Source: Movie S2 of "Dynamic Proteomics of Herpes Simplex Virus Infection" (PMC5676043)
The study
The authors infect a library of human H1299 lung carcinoma cell clones, each with a different host protein tagged with YFP at its own chromosomal location, with herpes simplex virus 1 (HSV-1). They follow single cells by time-lapse microscopy to ask how cell state relates to infection and how host proteins behave during it.

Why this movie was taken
It follows one clone, in which RPAP3 (RNA polymerase II-associated protein 3) carries the YFP tag (yellow). The virus carries a cyan fluorescent protein gene (CFP, shown cyan) driven by a CMV promoter, so cyan reports gene expression from the viral genome. The grey image shows the cells in transmitted light. One field, single panel, epifluorescence. In the screen, virus was left on the cells for 30 min at a multiplicity of infection of 0.5, washed off, and cells were imaged every 20 min for 12 h; this file has 60 frames and no printed clock or scale bar, so its exact interval and duration are unsure.

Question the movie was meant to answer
How do the level and distribution of RPAP3-YFP behave over time in individual cells after virus is added, in cells with and without CFP?

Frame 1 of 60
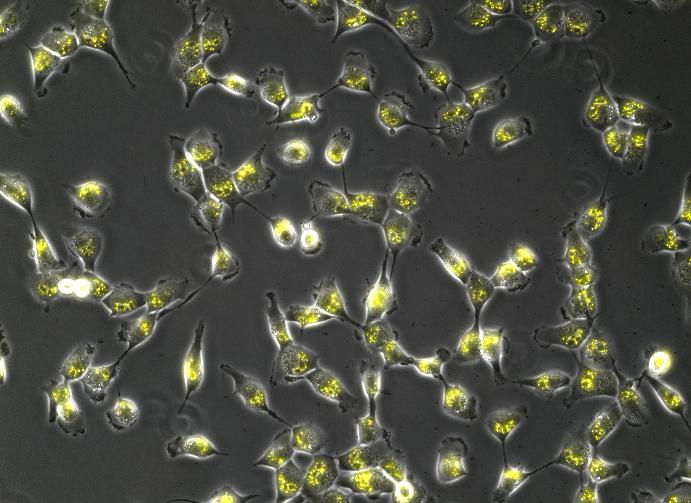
This field holds human lung carcinoma cells at the start of a contest over transcription. HSV-1 fuses with the host cell, its capsid travels to a nuclear pore, and the viral DNA enters the nucleus, where it depends on host RNA polymerase II. RPAP3 serves that machinery: in other work it is an HSP90 co-chaperone in the R2TP complex, helping to assemble polymerase II in the cytoplasm before import, as well as snoRNPs and other large complexes. The experiment asks whether RPAP3's amount or location changes once a viral genome becomes active, which CFP will report.

No cell shows clear CFP yet, so none has detectably expressed the viral reporter; that cannot tell us which cells already contain virus. Most cells are spread, with ruffled edges and long processes joining neighbours, and look healthy. A few are compact and phase-bright, either dividing, loosely attached or dying.

RPAP3-YFP is present in nearly every cell, as bright puncta over a diffuse background, clustered in the central part of the cell. Whether the puncta lie inside the nucleus or around it cannot be settled in widefield. Because they precede CFP, they are the baseline pattern here. Levels vary between cells, though rounded cells probably look brighter partly because they are thicker.

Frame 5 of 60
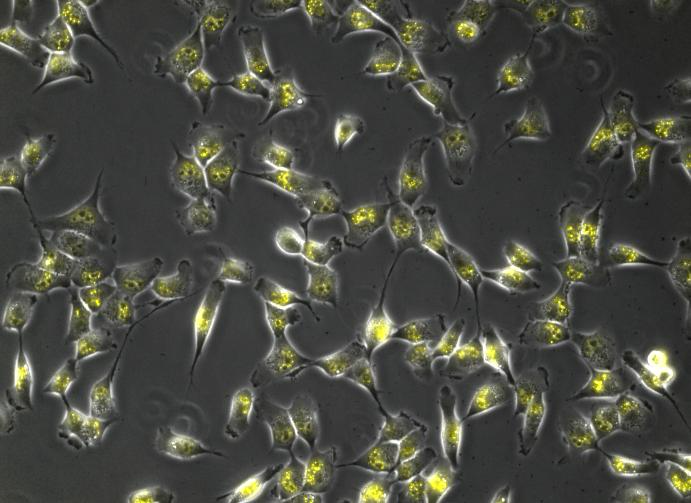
The cells are still behaving as a motile, growing culture, with little or no detectable viral gene expression: no cell shows clear CFP, and only the smooth round partner of the central pair sits at the limit of detection. That fits an early stage, when incoming genomes may have reached nuclei without yet producing enough reporter, but uninfected cells would look the same.

Meanwhile, cells crawl with ruffled fronts, trade neighbours and pull out long trailing processes. Several compact cells have flattened, so many of those seen at the start were viable. The very bright doublet on the left flattened within about two frames, probably daughters re-spreading after mitosis. In the central rounded pair, one partner spreads and ruffles while the other stays smooth and round. The bright cell at the right edge now appears as two round bodies, from division or death.

RPAP3-YFP holds steady to frame 4, then dims in the latest frame. Signal over the median cell's centre drops by about a fifth, but unevenly: some cells lose about a third while the brightest hardly change. The shared part could be a slight focus or illumination shift. The uneven part suggests that RPAP3 assemblies are beginning to disperse or shrink in some cells.

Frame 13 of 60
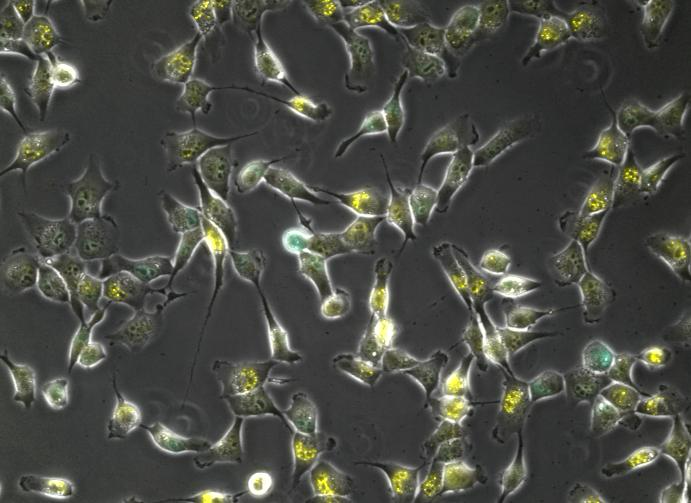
Viral genomes have become active: CFP first rises above background at about frame 6, in the smooth round partner of the central pair, and by frame 8 in a cell at lower right. By frame 13 about a fifth of the measurable cells show it, at varied strengths. This spread of onset and brightness probably reflects differences in genome number, entry time and cell state.

RPAP3-YFP is being lost from puncta cell by cell. More than half of the cells now have less than about half the starting signal over their centres. Every measured CFP-positive cell is among them, and the cell below the round one dimmed before its CFP became visible. About 40 low cells still lack CFP, beside others with bright puncta. That selectivity argues against a focus shift. These cells may be infected below CFP detection, or may be responding to something else. The residual diffuse signal fills a rounded area with darker holes, probably the nucleus around its nucleoli. Total signal across the field is down by over a third since frame 1, so redistribution alone is unlikely unless spread-out protein is too dim to show.

Uninfected-looking cells still cycle: the bright central CFP-negative cell rounds up, then apparently divides by frame 11. The right-edge pair re-spreads, favouring division over death there.

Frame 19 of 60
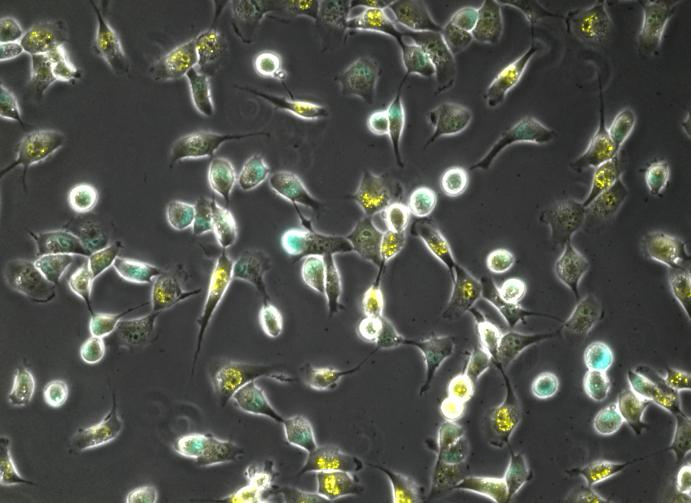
Infection is now reshaping the cells as well as driving viral expression. CFP appears in about half of the measurable cells and brightens in early expressers such as the central round cell and the lower-right one. Several cells then retract and stay round: one right of centre, already faintly CFP-positive, rounds by frame 16 and has not divided by frame 19. This fits HSV-1 cytopathic effect, in which other work shows cytoskeletal rearrangement and loss of adhesion. Mitosis or death could explain some round cells, and at least one very bright, CFP-negative cell is round too.

RPAP3-YFP now separates two populations more sharply. Cells with bright puncta mostly lack visible CFP and remain spread, whereas CFP-positive cells are largely diffuse. Among the flat, diffuse cells at left, CFP has since emerged in some and another has rounded, supporting infection below detection earlier. Loss comes first: in 28 cells followed from the start whose CFP appeared by now, central RPAP3 signal had halved in every one beforehand, by a median of six frames, though reporter maturation lengthens that lead. It settles near a third of its starting value. Rounding thickens cells and should raise the signal, so a real fall in RPAP3 is likely, alongside dispersal.

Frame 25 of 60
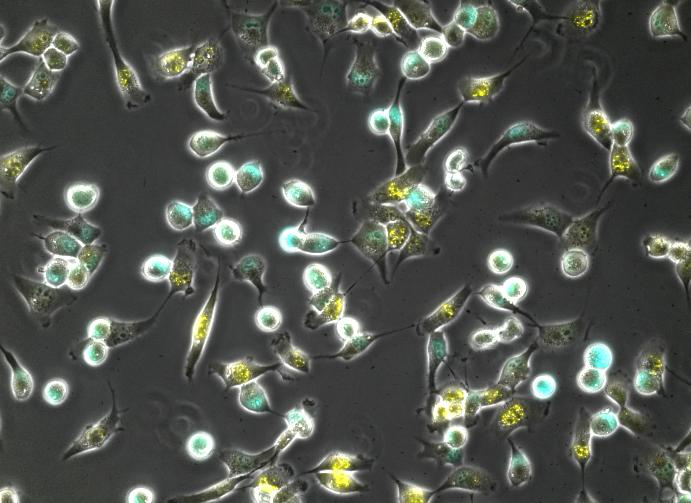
Rounding no longer has one outcome. The round cell left of centre near the top, whose RPAP3-YFP was already diffuse before it rounded at about frame 16, splits at frame 22 into two bodies that stay attached and refractile. Right of centre, a faintly CFP-positive cell that rounded at frame 19 becomes a doublet at frame 25, as does a second round cell with diffuse RPAP3. These may be slow mitoses in infected cells, or early fragmentation, so rounding alone should not be read as cytopathic effect. By contrast, the strongly CFP-positive cells at lower right stay round throughout without dividing, and other CFP-positive cells, such as one left of centre and one near the bottom, newly round up. This probably reflects infection weakening adhesion and cytoskeletal support.

RPAP3-YFP remains punctate mainly in CFP-negative cells. The very bright rounded pair apparently divides from frame 21, and the resulting cluster shows distinct puncta by frame 25. Rounding and division therefore do not by themselves abolish puncta for long, whereas round CFP-positive cells remain mostly diffuse. That strengthens the link with infection.

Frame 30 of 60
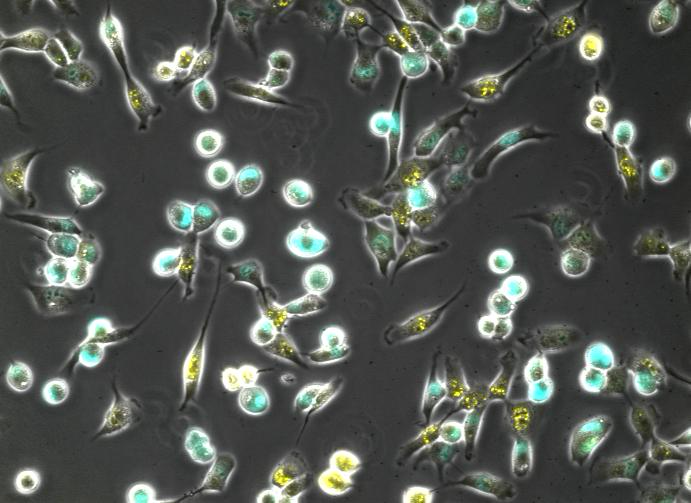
Viral expression keeps strengthening while CFP-negative cells continue to cycle. At least three cells with bright RPAP3-YFP and no evident CFP become doublets by frame 30: one near the top left, one at upper right and one below centre, which retracts, rounds by frame 29 and splits. RPAP3 puncta therefore still mark mainly cells without detectable viral expression.

Infected cells now appear to fuse. In the centre, a strongly CFP-positive round cell and its spread neighbour become one large body at frame 26, with CFP throughout. At lower right, a CFP-positive round cell and a punctate neighbour become one body at frame 28. CFP then gathers where the neighbour's puncta lie, presumably its nucleus, and by frame 30 the brightest puncta have lost over a third of their signal while the summed RPAP3-YFP there falls only about 15%. That points to rapid dispersal rather than immediate loss. HSV-1 glycoproteins can drive such fusion.

The two doublets right of centre diverge: one flattens into two faintly CFP-positive cells by frame 28, fitting division of an infected cell, while the other blebs and remains small and round, and may be dying. CFP also brightens in flat cells, so strong expression does not require rounding.

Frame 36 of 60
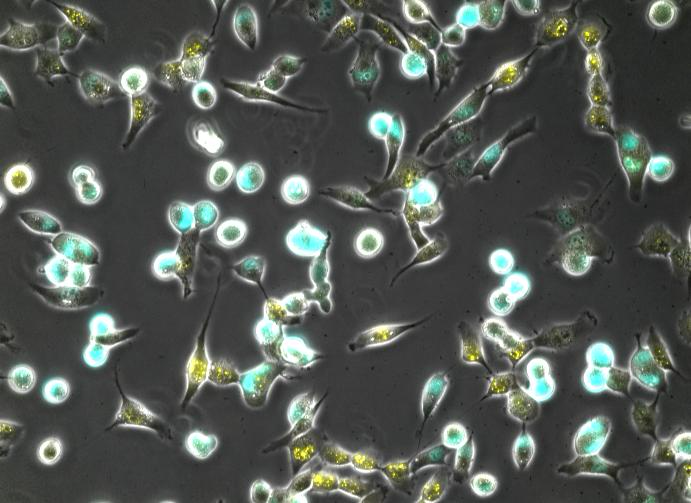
The culture keeps splitting into dividing cells and cells committed to viral expression. The very bright CFP-negative pair at the bottom breaks into several daughters, which spread into a chain. The bright round cell at upper right divides at frame 34, above an earlier doublet that is now flattening. These daughters regain or keep RPAP3 puncta, so mitosis only interrupts the pattern.

Cell fusion gains support. Below centre, a CFP-positive round cell and one of the newly divided punctate daughters beside it become one body at frame 33, with CFP throughout and some puncta still present. Below the upper-right chain, a round CFP-positive cell and its spread, punctate neighbour merge at frame 34. That body has two CFP-rich regions, probably two nuclei, and its brightest puncta lose about half their signal by frame 36. Viral factors reaching the shared cytoplasm and the second nucleus could disperse RPAP3; the cause is not visible here.

Rounding is not always final. One CFP-positive round cell left of centre elongates into a lobed shape from frame 33, through re-attachment or deterioration. A faintly CFP-positive cell near the centre, by contrast, rounds at frame 31 and does not divide. Another round cell, upper left of centre, abruptly becomes ragged by frame 36, either deteriorating or starting to re-attach.

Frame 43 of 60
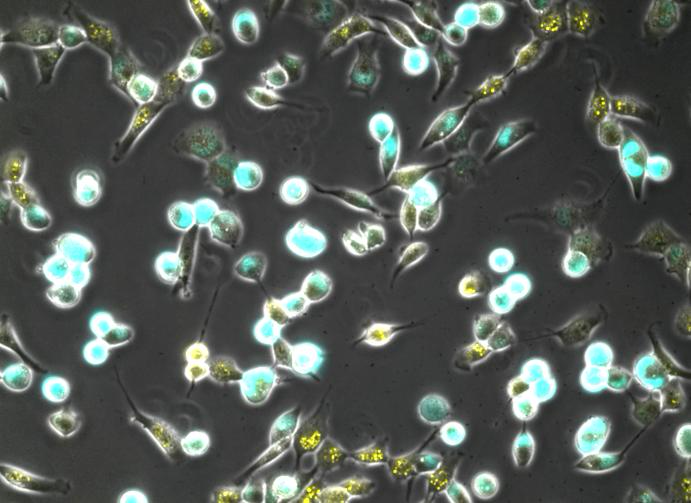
Viral expression and cell division continue side by side, so infection has still not reached, or not taken hold in, many cells. The bright, CFP-negative cell at the left edge divides by frame 38, one at upper right by frame 41, and the long-process cell left of centre by frame 43. The first two pairs of daughters spread with RPAP3 puncta.

The fused bodies change further. At upper right, CFP brightens in both presumed nuclei while puncta largely fade, consistent with viral factors dispersing RPAP3 in shared cytoplasm; below centre, the body rounds up and keeps a small patch of RPAP3 signal.

Rounded infected cells can also recover. The ragged cell upper left of centre re-spreads by frame 41, and the once-blebbing doublet right of centre flattens into two faintly CFP-positive cells by frame 43, which favours division over death. An isolated elongated one below centre rounds within a frame, then looks flatter and less refractile at frame 43, through swelling or re-attachment. The faintly CFP-positive central cell that rounded at frame 31 elongates and splits only at frame 43. That may be a delayed mitosis, which infection could slow, though fragmentation is possible.

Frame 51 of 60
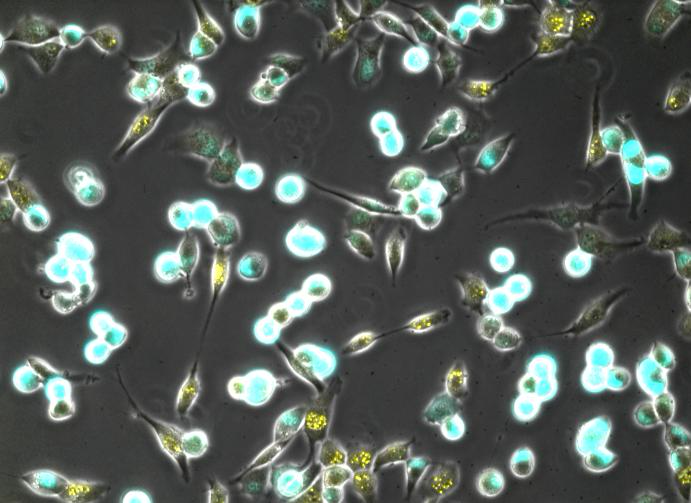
Uninfected-looking cells still complete mitosis quickly and restore their RPAP3 pattern. The isolated CFP-negative spindle cell right of centre rounds by frame 46, splits at frame 48, and by frame 50 its daughters have spread with puncta, still joined by a thin strand. While round, its signal looks more diffuse, so puncta may disperse during mitosis, though thickness blurs them. The long-process cell's daughters likewise elongate with puncta.

The faintly CFP-positive pair that split at frame 43 flattens into two intact cells, favouring delayed division over fragmentation. Their RPAP3-YFP stays diffuse, unlike that of the CFP-negative daughters, which again links the loss to infection rather than to mitosis. In the bottom chain, one cell that was punctate at frame 46 is diffuse by frame 51 without visible CFP, so puncta loss is still reaching new cells.

Late infection keeps rounding cells: the spread CFP-positive cell above centre contracts by frame 47 and stays round. One in the left cluster, rounded since frame 43, puts out irregular arms by frame 50, re-attaching or deteriorating, and a round cell above it swells a pale bleb, probably dying. The flat, low-refractility cell below centre retains CFP and an irregular, spread edge, so it has probably re-attached with its membrane intact.

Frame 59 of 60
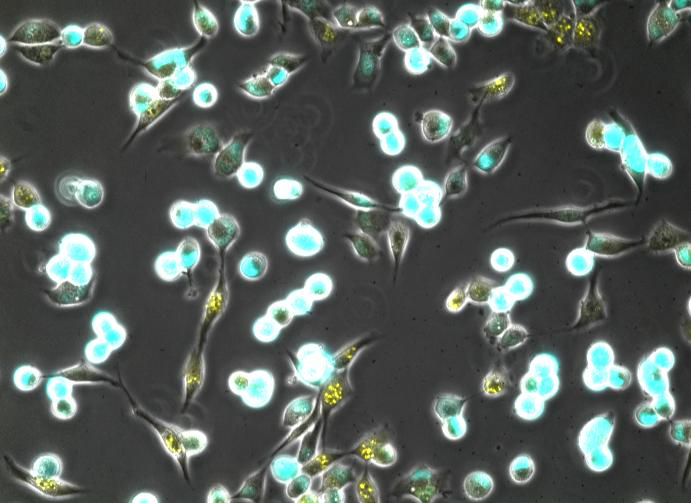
Cells keep fusing, which may carry viral products directly into neighbours. Below centre, a strongly CFP-positive round cell and the spread cell pressed against it merge over frames 52 to 55 into one large body that keeps the neighbour's process. In the upper-left cluster, a compact, strongly CFP-positive cell and a faintly positive, branched neighbour become one spread body at frames 54 to 55, with two CFP-bright regions, probably two nuclei. Near the bottom, a small CFP-positive cell and a spread punctate one appear to merge by frame 58, and the puncta then dim.

Contact alone does not disperse RPAP3: a punctate cell touching a CFP-positive pair pulls free by frame 59 with puncta intact. The spindle cell's two daughters break their strand by frame 54, probably completing abscission; both keep puncta, and one re-spreads along the fused body. In the bottom chain, the cell that had gone diffuse rounds by frame 54, like earlier infected cells.

One isolated round CFP-positive cell above centre shrinks abruptly by frame 58 and loses much of its CFP area, probably dying. The ragged cell in the left cluster has re-spread. Infected cells remain diffuse.

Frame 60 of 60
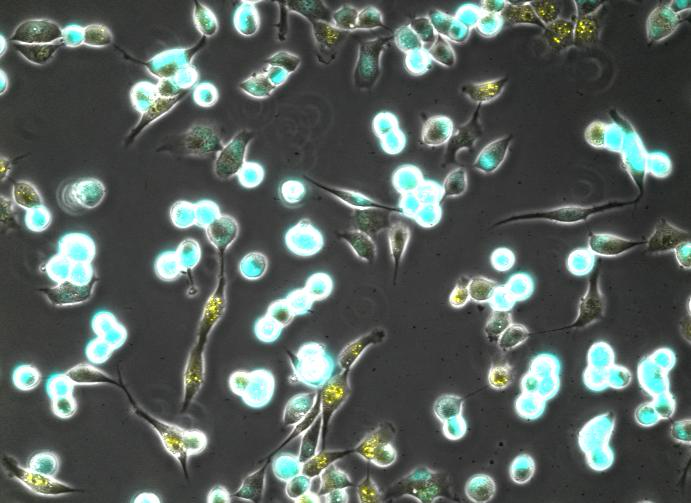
Little changes in this final interval, so the two populations persist. Cells with strong RPAP3 puncta still mostly lack visible CFP and keep moving: one at upper right draws in its trailing end and becomes crescent-shaped with its puncta intact. CFP-positive cells remain largely diffuse, with about a third of the central RPAP3 signal of CFP-negative cells, and most of the brightest are round.

The small, isolated CFP-positive cell above centre changes from oblong to round, with a pale rim. It may be deteriorating further, or a weakly attached body may simply have turned; a similar turn could explain why the pale bleb at left now overlaps its cell.

Across the movie, RPAP3 signal fell before CFP became detectable in most cells that could be followed, whereas CFP-negative daughters restored puncta after mitosis. Viral activity probably disrupts RPAP3 assemblies or their supply. The signal both spread out and fell overall; these images cannot tell degradation from reduced synthesis. Apparent fusions offer another route for viral products to enter a punctate cell, but they do not show how much fusion contributes to spread.

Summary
HSV-1 needs host RNA polymerase II, whose assembly RPAP3 supports in other work (PMC8355188). With no printed clock, I give times in frames (20 min each if the screen's interval applies). At frame 1 nearly every cell has bright RPAP3-YFP puncta and none clearly shows CFP. From frame 5 RPAP3 signal falls cell by cell. CFP first rises above background at about frame 6 (1.7 h after frame 1 at that interval), then appears at different times and strengths. By frame 13 over half the cells have lost at least about half their central RPAP3 signal, and two thirds of these still lack CFP. By frame 19 cells with bright puncta and CFP-positive cells form largely separate populations. From frames 19 to 60 CFP brightens greatly, and many expressing cells round up, probably from weakened adhesion and cytoskeletal change; some divide or re-spread, and others stay flat throughout. Punctate, CFP-negative cells keep crawling and dividing, and several daughter pairs show puncta after spreading. From frame 26 some neighbours appear to fuse, and a few cells deteriorate.

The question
Largely answered, at the level of displayed signal. Distribution: puncta are nearly universal at frame 1, patchy by frame 13, and from frame 19 found mainly in cells without visible CFP. Level: in 38 tracked cells that turn on CFP, central RPAP3-YFP falls to about a third of its start and stays there. Summed over whole isolated cells it is still only about 40%, so dispersal alone does not explain the fall unless spread-out signal drops below the display floor. The fall comes first: 35 of 38 halve before CFP is detectable, by a median of six frames (2 h at 20 min). Cells that stay CFP-negative mostly keep their signal, with exceptions. Bleaching is unlikely: bright CFP-negative neighbours persist, and in the companion YTHDC1-YFP movie field-wide YFP does not fall. Degradation and reduced synthesis cannot be separated, and the brightest round cells are too saturated to measure. Without a mock-infected RPAP3 control, the link to infection is an association.

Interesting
1. RPAP3 loss precedes visible CFP by a median of six frames, so it may be an early viral effect, though reporter maturation lengthens the lead; a few diffuse cells remain CFP-negative late, perhaps from stalled infection or neighbours' signals. Timing is fairly certain, cause is not. Test with ICP4 staining, UV-inactivated virus, a proteasome inhibitor and mock infection.

2. Cells that have lost puncta can still divide, perhaps slowly. A faintly CFP-positive cell rounds at frame 31 and splits at frame 43, giving two diffuse daughters; two others took about six frames (16 to 22, 19 to 25). CFP-negative cells took about one to five. Infection may delay mitosis without always blocking it. Cases are few and ranges nearly touch, so confidence is low. Test with a histone reporter, timing mitosis against CFP.

3. Apparent fusions (frames 26, 28, 33, 34, 52 to 55) include punctate cells. In the frame-28 and frame-34 bodies CFP enters the punctate area and the brightest puncta lose about 40 to 50% of their signal within two frames, while the local sum changes little. Shared cytoplasm may carry a puncta-dispersing viral factor. Fusion is likely; the mechanism is a guess. Test with membrane dye, confocal stacks and gB-null virus.

